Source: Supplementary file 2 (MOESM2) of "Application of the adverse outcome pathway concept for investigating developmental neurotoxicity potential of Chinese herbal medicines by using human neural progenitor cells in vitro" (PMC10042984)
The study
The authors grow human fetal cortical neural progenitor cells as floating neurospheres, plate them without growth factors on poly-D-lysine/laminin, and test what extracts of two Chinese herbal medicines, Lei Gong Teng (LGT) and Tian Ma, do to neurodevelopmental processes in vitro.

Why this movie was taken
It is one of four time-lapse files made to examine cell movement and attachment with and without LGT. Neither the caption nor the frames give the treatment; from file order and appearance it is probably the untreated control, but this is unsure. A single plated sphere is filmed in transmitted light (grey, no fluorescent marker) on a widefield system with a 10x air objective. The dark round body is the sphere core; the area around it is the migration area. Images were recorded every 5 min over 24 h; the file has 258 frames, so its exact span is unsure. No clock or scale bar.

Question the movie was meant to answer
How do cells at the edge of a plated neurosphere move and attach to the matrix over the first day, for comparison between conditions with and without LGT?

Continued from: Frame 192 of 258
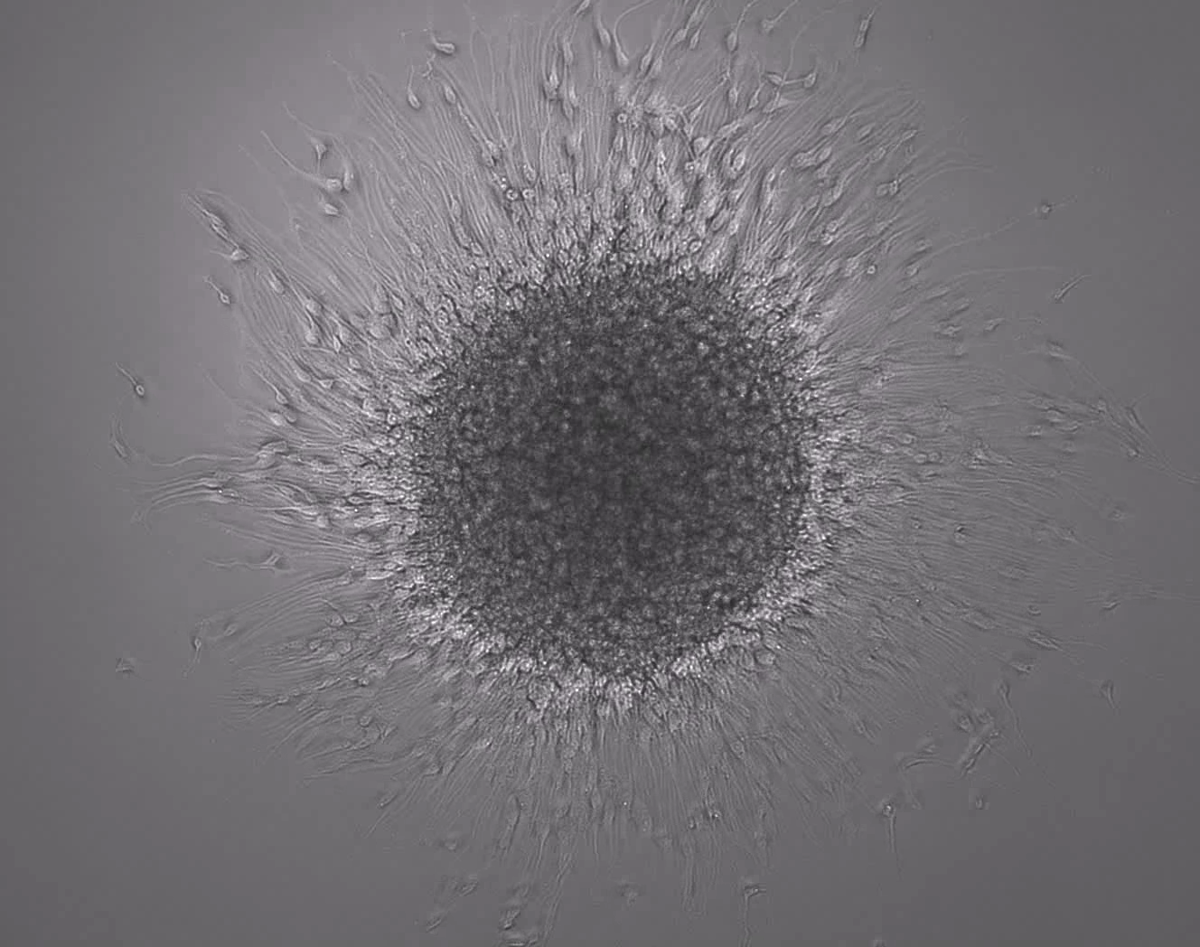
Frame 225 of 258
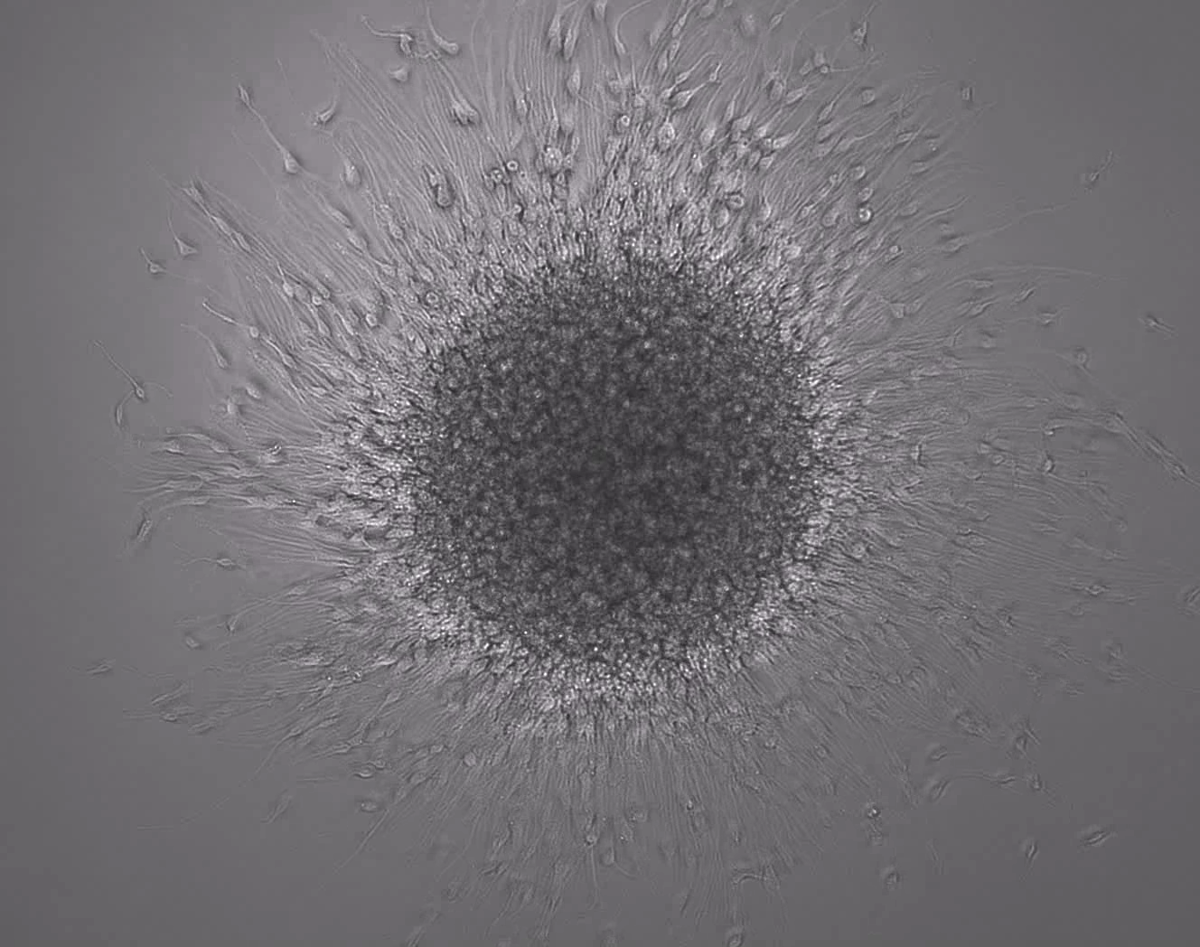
The sphere is still recruiting and spreading cells, but the balance between process growth and nuclear movement differs around its rim. Over about 2.75 hours, somata reach the ends of the already anchored processes on the branched-process flank. In the neighbouring sparse sector, fibre fringe and cell bodies both move outward, so tips have not stalled generally. Along the sparse far arc more migrants lie scattered beyond the fringe, probably gripping the matrix directly.

Single cells show how reversible the outward step is. One isolated migrant withdraws its leading process, extends a new one the opposite way and slides back by about an eighth of a core radius, then returns to its starting point, grows a fresh outward process and ends with one about twice as long as at the start. It probably tests its surroundings before committing, without a fibre to hold its direction. The lone migrant described earlier again carries its soma outward, by about a quarter of a core radius.

Division continues away from the core. On the branched-process flank a migrant rounds for a little over an hour and then cleaves, and on the sparser side another, round for at least an hour and a half, splits into two bodies at about the same time. A pair near the collar stays round almost throughout, so recent daughters or weakly attached cells are possible.

The core widens only slightly as its margin blurs further, and attachment holds.

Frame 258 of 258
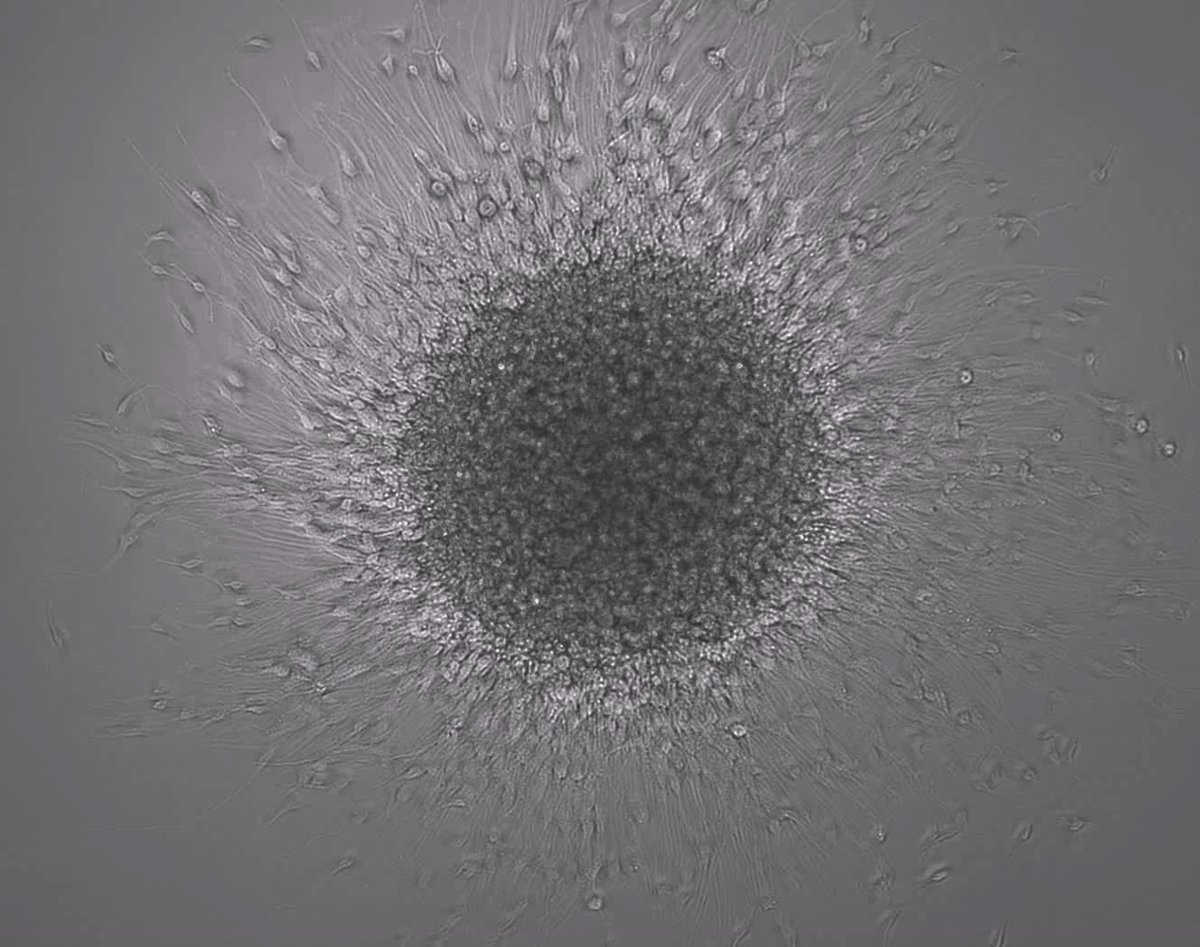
In the last roughly 2.75 hours the sphere keeps exporting cells, and process growth revives in the shoulder and flank around the lone migrants, where fibre tips advance by about a quarter to a third of a core radius. Somata follow, and the collar broadens while the core widens only slightly.

One lone migrant shows pulling most clearly: its soma moves about a quarter of a core radius, close to where its leading process had ended. Most of the shift comes in the first half, after which it stays nearly put. This fits an anchored process drawing the nucleus forward in bouts.

Rounding continues. A collar cell stays round in place for well over an hour, and two neighbouring outer cells become round near the end where elongated cells had lain. Division or weakened adhesion remains possible, as the recording ends before any outcome.

Overall, cells gripped first, moved individually, and kept leaving without general detachment, a plausible control pattern, though untreated status is unconfirmed.

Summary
Human cortical progenitors leave a plated neurosphere by gripping the matrix first and moving their nuclei later. In other neural migration, integrins bind laminin while actomyosin and microtubule motors pull the nucleus; none of these is labelled here. At the start, thin radial processes already surround a compact core with few cells outside. By about 5 h (frame 63, at 5 min per frame) the processes exceed one core radius in many sectors, and spindle-shaped somata stream from the rim. By about 11 h (frame 129) cells fill the outer fibre zone, some lie beyond it, the sharp rim has broken into a dense collar, and the first migrants have divided. From about 11 to 16 h (frame 192) somata catch up with slowly advancing tips in several sectors. By about 21 h (frame 258) process growth has revived locally, the collar is broader, and cells are scattered toward the field edges. The core's outline has widened by a little under a fifth and its interior has stretched by about a quarter, so cell exit and flattening probably proceed together.

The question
Rim cells attach through long radial processes, then move outward individually, mostly along those processes or their neighbours' fibres. Nuclei advance in bouts that include reversals, as the lone migrants show between frames 159 and 225. Frames 1 and 63 show grip preceding soma exit; frames 129 to 258 show sustained migration, including cells beyond the fibres. Cells round up to divide on the way, but no general detachment occurs. The movie answers how cells move and attach clearly at this scale, but it answers the whole question only partly. The first attachment happened before recording, late migrants may have left the field, and adhesions are unlabelled. Of the three companion spheres, one spreads like this one, one extends fewer, bundled processes, and one loses nearly all its protrusions and ends round. That supports reading this sphere as a control, but no treatment is stated, so this movie alone cannot show an LGT effect.

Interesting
First, the core spreads from the very start, by about 3 to 4% per 2.5 to 2.75 h at first and more slowly at its outline near the end, while cells leave. The cells inside it move apart, so this is not only the rim softening. Matrix adhesion may be overcoming cell-cell adhesion; continued division could add volume. I am confident of the widening, less so of the cause. Side-view confocal imaging, cadherin or integrin blocking and EdU labelling would separate these.

Second, migrants divide outside the core. At least seven rounded cells cleave in two (frames 103, 110, 142, 159, 165 and two near 214), most about 40 to 90 min after rounding and one after about 2.5 h. In similar cultures, cells outside the core are radial glia-like and express Ki-67 (PMC8915868), so the migration area probably grows by division as well as by exit. I am confident of these divisions; one other cell rounded and recovered without dividing, and the cells round at frame 258 have no recorded outcome. A live histone reporter plus a death dye would test the rest and give daughter fates.

Third, cells cross the matrix beyond the fringe, especially along the sparse arc (frames 129 to 258), so some may not need glial-like fibres. I am fairly confident, though very thin fibres could be missed. Marker staining after tracking would show whether they are glial, neuronal or progenitor cells; varying laminin would test direct matrix guidance.

